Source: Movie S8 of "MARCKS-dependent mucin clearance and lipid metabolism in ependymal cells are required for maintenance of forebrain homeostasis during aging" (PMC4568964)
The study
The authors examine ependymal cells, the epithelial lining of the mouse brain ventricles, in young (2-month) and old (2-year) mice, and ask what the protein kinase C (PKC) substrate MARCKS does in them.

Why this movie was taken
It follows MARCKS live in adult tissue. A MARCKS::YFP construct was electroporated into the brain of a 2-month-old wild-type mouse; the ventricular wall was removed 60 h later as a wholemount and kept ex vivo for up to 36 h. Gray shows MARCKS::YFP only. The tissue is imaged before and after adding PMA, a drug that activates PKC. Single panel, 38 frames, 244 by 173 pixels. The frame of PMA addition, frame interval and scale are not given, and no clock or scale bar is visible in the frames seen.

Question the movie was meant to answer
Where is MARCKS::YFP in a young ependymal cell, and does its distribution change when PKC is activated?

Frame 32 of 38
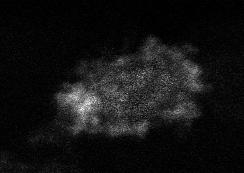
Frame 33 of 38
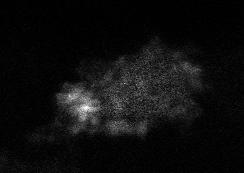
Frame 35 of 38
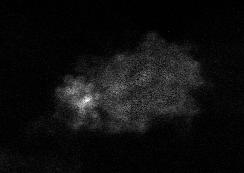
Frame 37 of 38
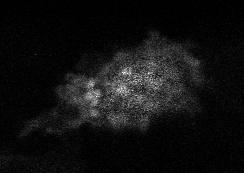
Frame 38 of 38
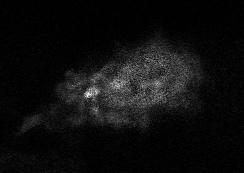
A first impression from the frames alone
The rich end loses MARCKS from its outer side, and the remainder condenses into foci and then one compact spot at the neck. Seen: two foci at frame 33, a short streak at 35-36, several foci roughly in a row across the neck at 37, and one compact spot with a weaker focus below it at 38. Meanwhile the outer part of the rich end goes dim. Established: phosphorylated MARCKS can leave the plasma membrane and has been reported on internal vesicles in some cells. Inference: diffuse release alone should fade this end evenly, so the remaining pool may be gathering on clustered vesicles, at a junction or on a surviving fold. A row along one boundary hints at a structural site. A changed section through a folded membrane is the main alternative.

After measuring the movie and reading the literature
Fading bright end leaves a late compact spot
In one brain-lining cell, after a drug frees the protein MARCKS from the membrane, the brightest end fades unevenly and a small spot stands out in the last frame, but the movie cannot tell protein gathering there from a leftover or from a shifted view.

What cannot be done comes first: this is one cell, one grey channel, no depth series and no organelle marker, so the cause of the late spot is untested.

Before PMA, MARCKS::YFP lines the cell edge and is richest at one lobed end. Afterwards it leaves the edge and fills the cell, as the paper reports. In this one young cell the rich end does not fade evenly. Its outer lobe drops from 1.3-2.0 to 0.55 relative to the whole cell, while a compact spot stands out in frame 38.

Is the remainder really more concentrated? Within the rich end, yes, at times. The brightest 50 pixels hold 5.2-6.2% of its signal in all 14 pre-PMA frames, 6.7-7.4% in frames 33-35 and 8.3% in frame 38. Simple uniform fading with uniform haze fits frames 29 and 31 but fails at the peak in 33, 34 and 38. This went against my first reading.

A steady process from foci to one spot is not supported. The share returns to its earlier range in 36-37. The peak never exceeds its earlier level relative to the whole cell. The end was already patchy before PMA, though individual patches cannot be traced to the last frames because matching is poor.

That flat peak does not rule gathering out. In an artificial test, moving only a tenth of the lost signal into a spot gave values like frame 38; moving a quarter gave a much brighter spot than was seen. So large-scale gathering is unlikely, but a small one remains possible.

The view also changes. From frame 35 the lobe shifts 8-12 pixels, other parts shift by different amounts, and a thin process is lost and regained. The early rise at 33-35 starts before the largest shift, so geometry alone is not enough.

Neither of the two other live movies shows a neck spot. The old-tissue cell responds weakly; cultured cells show rings on many vacuoles, which keeps an organelle reading open.

I favour uneven release that leaves a bright core, sharpened by a changed section (55%), over limited gathering on organelles (25%). The paper reports the release and the organelle idea; Fig. 1F by eye stops near frame 33, and Figs S1 and S2 show no single neck spot. A fast z-stack with membrane and organelle markers would decide.

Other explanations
A. A small part of the released MARCKS gathers on organelles near the neck, about 25%. For: the paper states label concentrates on vacuole-like organelles (Fig. S2; S7); extra foci at (120,89) in 37 and (117,85) in 38; the 10% control fits. Against: no ring resolved; crisp in one frame; share back to pre-PMA level at 36-37.
B. Section or tilt change alone makes the spot, about 10%. For: displacement and process changes. Against: concentration already rises at 33-35, beginning before the largest shift; label moves inside progressively from 28 on.
C. Structural anchor (junction, basal-body patch), about 5%. For: rough row at 37. Against: row lost at 38; no marker.
D. Shrinkage or damage, about 5%. For: low edge moves in; S7 cell retracts. Against: mask area drops only at 38.

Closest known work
PMC4568964 (opened, nearest): same PMA-induced release and later label on internal vacuole-like organelles; differs in rings across the cytoplasm. Left as new: outer-first loss of one rich end with a compact remainder, one cell. PMC6733457 (opened, passages): MARCKS-GFP leaves membrane for cytosol on PKC activation in insulin cells; measured as cytosolic gain, no foci in passages read. PMC5964646, PMC4602126 (opened, passages; reviews): membrane-to-cytosol switch and vesicle partners; no such spot in passages read. PMC3184067 (search result only): MARCKS and mucin granules.

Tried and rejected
My first verdict, 'leftover, no accumulation', was withdrawn: the injected control shows that a flat peak / cell ratio cannot exclude gathering of about 10%. Calling it an artefact was also withdrawn, since uniform fading fails. Fixed-position intensity at (88,94) rises from 1.3-2.1 before PMA to 3.3 at 38, which favours accumulation, but the pattern moves 9-12 px through that position. Noise-corrected absolute intensity: unusable, scale jumps across the PMA cut. Whole-cell foci count: pre-PMA rim patches give 14-24 per frame, so not specific. Tracking single foci at 37-38: match too weak.

